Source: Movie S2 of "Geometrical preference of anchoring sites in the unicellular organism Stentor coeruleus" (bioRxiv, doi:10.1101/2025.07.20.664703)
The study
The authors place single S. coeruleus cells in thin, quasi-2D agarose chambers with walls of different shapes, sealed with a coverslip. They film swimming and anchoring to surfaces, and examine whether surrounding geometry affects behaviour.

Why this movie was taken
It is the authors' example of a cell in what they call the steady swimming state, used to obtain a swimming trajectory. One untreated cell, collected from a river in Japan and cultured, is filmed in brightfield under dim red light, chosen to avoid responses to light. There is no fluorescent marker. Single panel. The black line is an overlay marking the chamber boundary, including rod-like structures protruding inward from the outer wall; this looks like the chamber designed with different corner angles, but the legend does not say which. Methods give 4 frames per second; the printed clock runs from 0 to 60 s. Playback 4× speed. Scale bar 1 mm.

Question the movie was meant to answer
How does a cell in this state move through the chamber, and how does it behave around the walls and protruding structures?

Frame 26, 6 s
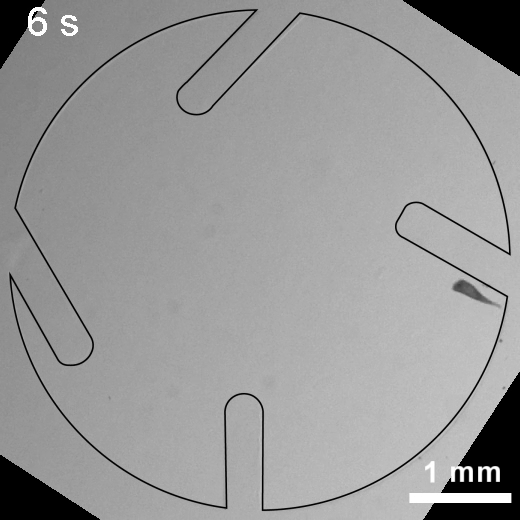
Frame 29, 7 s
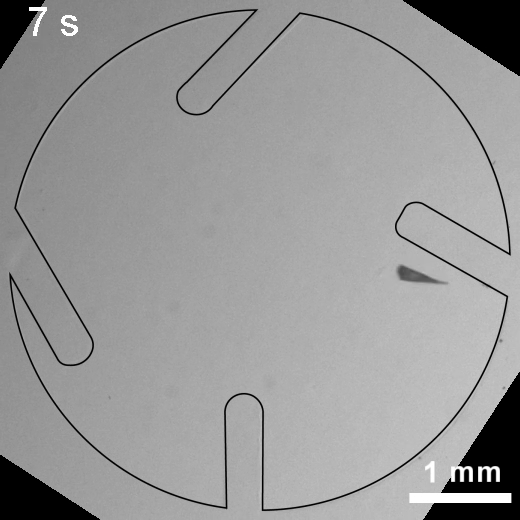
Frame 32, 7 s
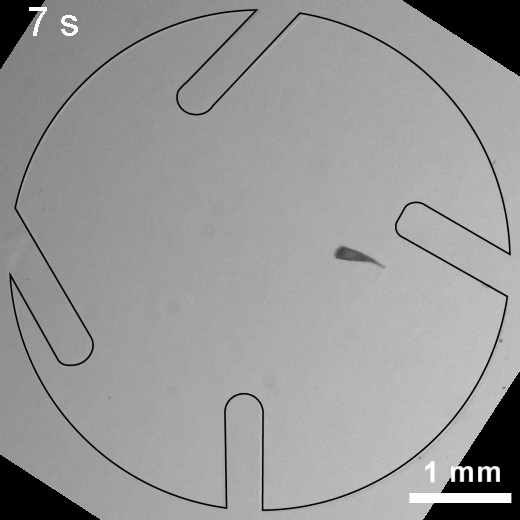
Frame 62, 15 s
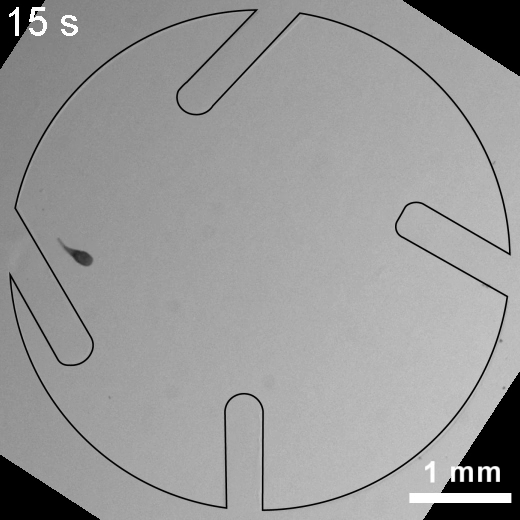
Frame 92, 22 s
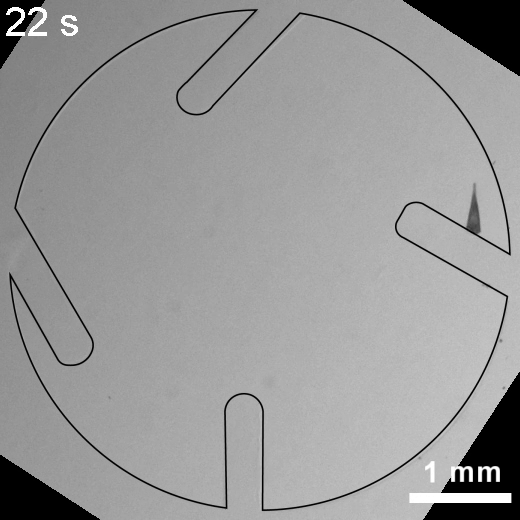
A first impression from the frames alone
Steady turning away from walls may reveal a cell that has stopped rolling, so its built-in asymmetry becomes a tight circle. Seen: after the second wall encounter the cell keeps turning left at about 50° per second at 0.3-0.4 mm/s, even well clear of side walls, and looks shorter and denser. In the sampled frames 55, 62 and 69 the body appears bent concave to the same side, the inside of the turn. During cruising the tail curve changes side while the path stays nearly straight. Known: rolling about the long axis averages out a swimmer's asymmetry and gives a helical path; without rolling the same asymmetry gives a circle. Inference: contact with floor or lid, or a change in ciliary beat, arrested rolling for some seconds, and renewed rolling restored both the straight path and the long outline at about 17 s. This would explain turn, shape and slowing with one hidden variable. It extends the notes' tilted-front idea by explaining why turn rate and shape stay constant.

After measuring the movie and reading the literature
Bumped swimming cell briefly shortens and circles left
Once in one minute-long movie, a swimming Stentor that had bumped into a corner shortened by about a fifth, lost most of its usual corkscrew roll and turned steadily left for five seconds before swimming straight again, much like the circling its authors already describe for cells about to anchor.

The event is real but single. At about 12 s a cell that has just met the wide corner shortens from 564 to 439 µm and turns left by 269° in five seconds. Part of the turn is beside the wall; the last 116° is clear of it at the same rate, so wall steering is not the whole cause. Speed is not constant: 0.13 mm/s while nearly pivoting on its tail, then about 0.32, against 0.91 in cruising.

Two tests of the interpretation could be run. First, does the bend alternate at the cruising roll rate? No: in six cruising stretches it never kept one side for more than 5 frames, and here it kept the inside for 23. The front edge, however, did reverse once, at frame 62, so roll was slowed about threefold rather than shown to stop. Second, is a fixed bend special to this turn? No: 4 of 5 slow episodes in this movie have bend runs of 15-31 frames, one while pinned in a corner and one while turning right with the front bent left. Only 1 of 5 is a shortened forward circle that continues in open fluid. Fixed bend, and probably slow roll, thus go with slow post-contact phases in general; they do not by themselves set a circle.

Elsewhere, 1 of 4 movies opened has a similar event: in S1 a cell shortens, bends left, turns left and recovers, though close to a rod and sampled too coarsely for roll. S10 goes against the reading: the left turn continues while the bend changes side.

The single-variable claim fails in part, because loss of roll does not shorten a cell. The pear-shaped body with rounded front suggests partial contraction; rigid tilt alone would need about 350 µm where Fig. 2A gives 300, but a 26% fall in apparent volume means some out-of-plane bend is likely. Floor or lid contact is untested, and needs side views and other depths.

The mechanism is the authors' own. They state that steady asymmetry gives a helix through rotation, and that post-transition cells, which do not rotate, circle ventral side inward without a wall. Fig. 3C and Fig. S4 plot this very hook, and S4 also shows open loops, mostly after the transition but also in at least one steady track. What remains is a small addition: one brief, reversible episode in which shortening, slow roll and turning begin and end together, hidden in their analysis by ±10 s smoothing. Whether it is a failed start of the transition is a guess.

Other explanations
1. Ordinary avoiding reaction with altered ciliary beat, no distinct state (about 0.3). For: 5 of 5 slow episodes in S2 follow wall or corner contact, with turns either way (3 left, 2 right); Paramecium turns by tilting its rotation axis (PMC9946239). Against: no backing in 46-68; the cell stayed short for about 5 s.
2. All cilia slowed, roll falling with speed (about 0.1 alone, may contribute). For: front-edge period 18 frames × 0.29 mm/s is about 1.3 mm per cycle, near the cruising 1.3-1.4 mm (arithmetic). Against: bend kept one side over 1.65 mm of path, median 0.42 mm over the movie.
3. Pivot on a stuck tail (early part only). For: tail 0.06-0.11 mm/s and head 0.21-0.31 in 51-54. Against: tail moves 0.16-0.37 mm/s later in the turn.
4. Depth tilt mimicking shortening (about 0.1). For: apparent volume fell from 4.9 to 3.65, 26%, so hidden thickness or out-of-plane bend is likely. Against: pure rigid tilt needs about 350 µm of height; Fig. 2A labels thickness 0.3 mm; the width profile changed shape.
5. Wall steering: can help in 49-58, but not in 59-68, where the rate was unchanged.

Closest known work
Nearest: the source preprint itself (no PMC id; opened), same cells, same circle-without-roll mechanism, and plotted loops; left as new is only the frame-by-frame link between shortening, slowed roll and the turn in one brief, reversible event. PMC9946239 (passages opened): collision-triggered turn by tilted rotation axis in Paramecium, which keeps spinning. PMC9663998 (passages opened): Stentor shape and speed modes; passages returned do not describe this turn. PMC4541324 (passages opened): rare circling, and bending against walls, in confined Paramecium; no roll measure in the passages returned. PMC6284593 (not opened, search abstract only): ciliates sliding on surfaces.

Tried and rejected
Integrated optical density to separate tilt from contraction: drifts near walls, not used. Apparent volume: fell 26%, shows hidden depth but does not choose its cause. Texture correlation for S2 and S3 being one recording: 0.49 against 0.33 for S2 and S1, suggestive only. S1 sampling too coarse for roll. Ventral side from the front slope in 49-60: the rounded front gives only the tip offset. Fixed bend as a specific marker of this event: rejected, present in 4 of 5 slow episodes.

